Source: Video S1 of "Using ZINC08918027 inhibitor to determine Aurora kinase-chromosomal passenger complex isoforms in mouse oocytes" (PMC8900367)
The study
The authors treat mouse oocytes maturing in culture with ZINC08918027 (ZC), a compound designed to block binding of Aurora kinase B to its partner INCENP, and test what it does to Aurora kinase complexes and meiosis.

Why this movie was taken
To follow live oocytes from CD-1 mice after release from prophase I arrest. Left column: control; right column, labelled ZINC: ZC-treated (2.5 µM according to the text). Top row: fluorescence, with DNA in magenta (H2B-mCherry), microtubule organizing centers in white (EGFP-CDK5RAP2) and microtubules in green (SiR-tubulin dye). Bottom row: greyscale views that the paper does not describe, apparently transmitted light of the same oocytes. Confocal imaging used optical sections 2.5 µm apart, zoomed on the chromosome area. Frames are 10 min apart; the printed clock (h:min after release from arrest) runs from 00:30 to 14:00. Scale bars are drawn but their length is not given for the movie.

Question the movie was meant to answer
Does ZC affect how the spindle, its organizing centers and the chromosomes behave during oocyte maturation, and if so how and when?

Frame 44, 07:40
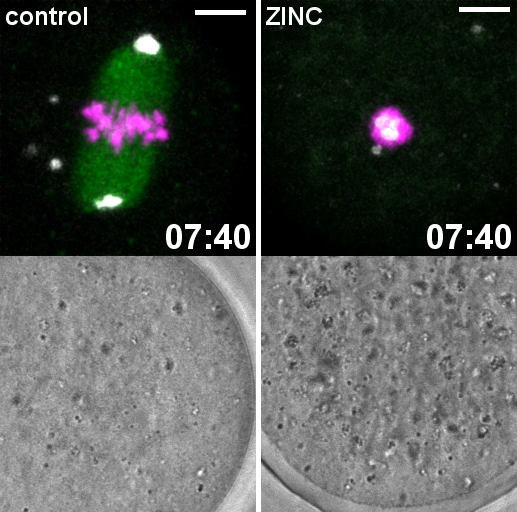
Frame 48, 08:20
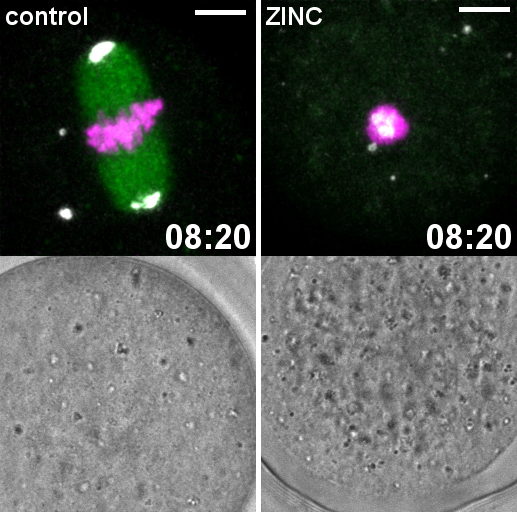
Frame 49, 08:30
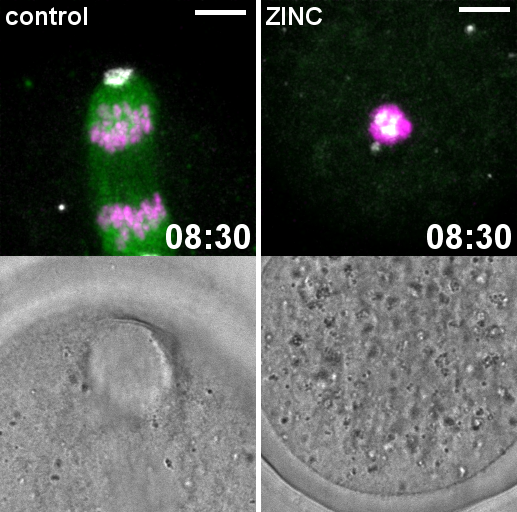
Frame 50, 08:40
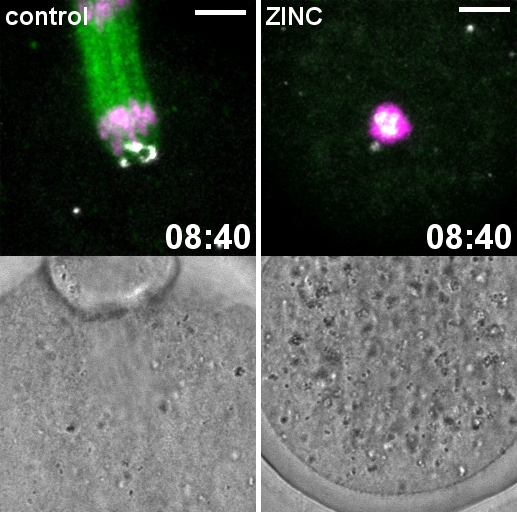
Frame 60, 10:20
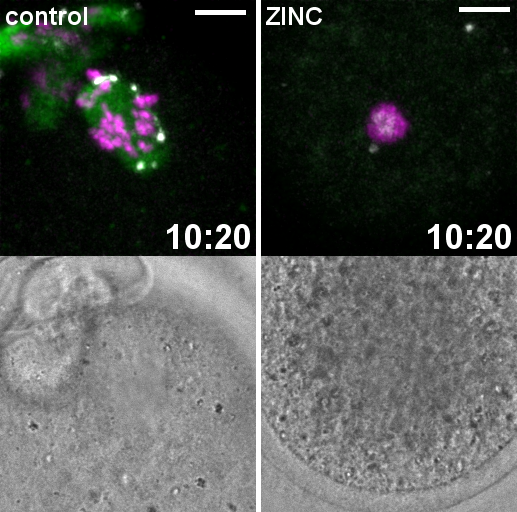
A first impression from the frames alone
MTOC material crosses to the midzone side before the new spindle forms, and that side supplies a meiosis II pole. At 08:40-08:50 CDK5RAP2 lies behind the retained homologs. By about 09:10-09:20 a clump faces the midzone. At 10:00 the thin microtubule bridge ends at or very near this clump on the edge of the new microtubule ball, and CDK5RAP2 stays on that side as the spindle becomes bipolar. The anaphase remnant may thus recruit an MTOC and bias the meiosis II axis, helping explain why bipolarity is reached faster than in meiosis I.

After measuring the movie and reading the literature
One old spindle pole supplies both new poles
In one untreated mouse egg, the organizing material at the inner end of the first division spindle appears as three clumps, the largest of which comes to face the polar-body side, where the old spindle's last microtubules end, and becomes one pole of the second spindle while the other two form the opposite pole; how the clump gets there cannot be told from this flat movie.

What cannot be settled comes first. This is one oocyte, one event, z-projected, at 10-min steps, with no second movie. Depth, ablation and motor tests are missing. A rigid-rotation test fits the crossing to about 1 px, but also fits a simulated moving clump, so it does not decide.

After the first division a mouse oocyte must at once build a second spindle, without centrioles, from the material left at one pole of the first. The paper uses this control only to show normal meiosis I, and its figure jumps from 08:30 to 14:00; Figs 1 and 3 show nothing of this step.

The observation holds in this oocyte. At 08:40 the bright CDK5RAP2 lies on the outer side of the retained chromosomes. From 08:50 three clumps can be followed: a large bar, a right clump and a small low dot. Relative to the chromatin, the bar goes from 15 px on the far side to 17 px on the midzone side in 20 min and stays there; the low dot never changes side. At 10:00 the last strand of the old spindle, 11 px wide, ends on the bar. The bar becomes the upper-left pole of the second spindle, and the other two clumps merge by 10:50 into the opposite pole. So both second poles can be traced to pieces of one first pole.

How the bar gets there is open. Of its 32 px shift, 13 px is shared by the other clumps, as expected if chromosomes also move poleward among them. The rest may be active transport or rolling. The field follows the chromatin and bright-field registration failed, so there is no fixed reference. Between 10:20 and 10:50 the poles come as close as 49 px, and identity then rests on size and continuity.

The causal proposals are not supported. Contact with the bridge is not recruitment. The new axis starts near the old one but wanders between 40 and 69 degrees. The speed argument fails, because this oocyte has two opposed MTOCs and an elongated microtubule mass from its first frame, and published work links rapid meiosis II bipolarization to the cytoplasm (PMC7253481).

The nearest known result opened is MTOC splitting and sharing in meiosis I (PMC4501430). What is left as new is the tracing of one inherited pole into two second poles in a single oocyte, and older fixed-cell studies that I could not open may show part of it. It is a real, ordinary-looking step, worth checking in the authors' raw stacks (the legend states 3 replicates of 10 oocytes per treatment).

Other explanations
(a) Rolling or tilting of the chromatin with attached MTOCs. For: rigid fit to about 1 px over 08:50-09:50; bar-right (27-34 px) and right-low (30-40 px) distances nearly constant while bar-low opens 16 to 35 px. Against: the bridge stays continuous in the image plane; by 10:00-10:10 the bar stands 40-56 px out at the bridge-facing edge. That is late, and the spindle is then also growing. About 35%. It leaves the origin of the poles unchanged.

(b) Chromosomes moving poleward past MTOCs. For: all three clumps shift 13 px or more towards the midzone relative to chromatin between 08:50 and 09:10. Against as a full account: the bar shifts 19 px more than the others. A contributor, about 15% as main cause. My earlier argument that the chromatin stays still in the image is withdrawn, because the field follows the chromatin.

(c) New material at the midzone side. Against: the bar is traceable at 08:50, 09:00 and 09:10 with no far-side bar left. About 5%.

(d) Pole identity lost or swapped at 10:30-11:00. For: two-pole distance falls to 49 px. Against: the upper clump stays on its side and is larger than the opposite one from 10:40. About 10-15%.

(e) Faster bipolarity in meiosis II comes from the cytoplasm. For: PMC7253481 reports bipolar MII within 0.1 h against 3.4 h in MI, Ndc80-independent, with upregulated Prc1. In this oocyte two MTOCs already face each other and the microtubule mass is elongated from 00:30 (ratio 2.1-3.0), so the first reader's speed comparison fails here. Preferred over the remnant, about 80%.

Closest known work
Nearest opened: PMC4501430 (passages). Meiosis I MTOCs are decondensed, stretched and split so that two poles can share them. Same: MTOC material is divided and shared between poles. Differs: there at nuclear envelope breakdown from many MTOCs; here after anaphase I from one inherited pole. Left as new: following the clumps from that pole to both meiosis II poles, in one oocyte. Its reference to mitotic centrosome fragments moving away from the division plane in anaphase (Rusan and Wadsworth 2005, not opened) is the opposite direction.

PMC7253481 (passages): rapid MII bipolarization; no MTOC fate in passages read.
PMC6680117 (passages): stage timing from anaphase I to metaphase II; chromosomes only.
PMC4319955 (passages) and PMC4652202 (passages): PLK1 and Cep55 move from poles to midzone; protein relocation, not a pole precursor.
PMC2556383 and PMC6168266 (passages): no such event found.

Not opened: Carabatsos 2000 (title seen) and Combelles and Albertini 2001 (from memory) on centrosome or gamma-tubulin sorting may already describe MTOCs on both sides of telophase I chromosomes.

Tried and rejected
First tracker wrong, replaced and re-measured without MTOC pixels in the chromatin mask (crossing unchanged). Repeated frames: none. New midzone material: not supported. Rigid rolling: fits, but so does a simulated moving clump, so undecided. Bright-field registration to get a fixed reference: failed, and my image-coordinate argument is withdrawn. Speed by aspect ratio: mask includes polar-body signal at 10:00-10:10 and meiosis I is elongated from the first frame, so no support. Ten literature searches: none follows MTOC clumps from anaphase I into MII poles; titles and abstracts of open papers only.

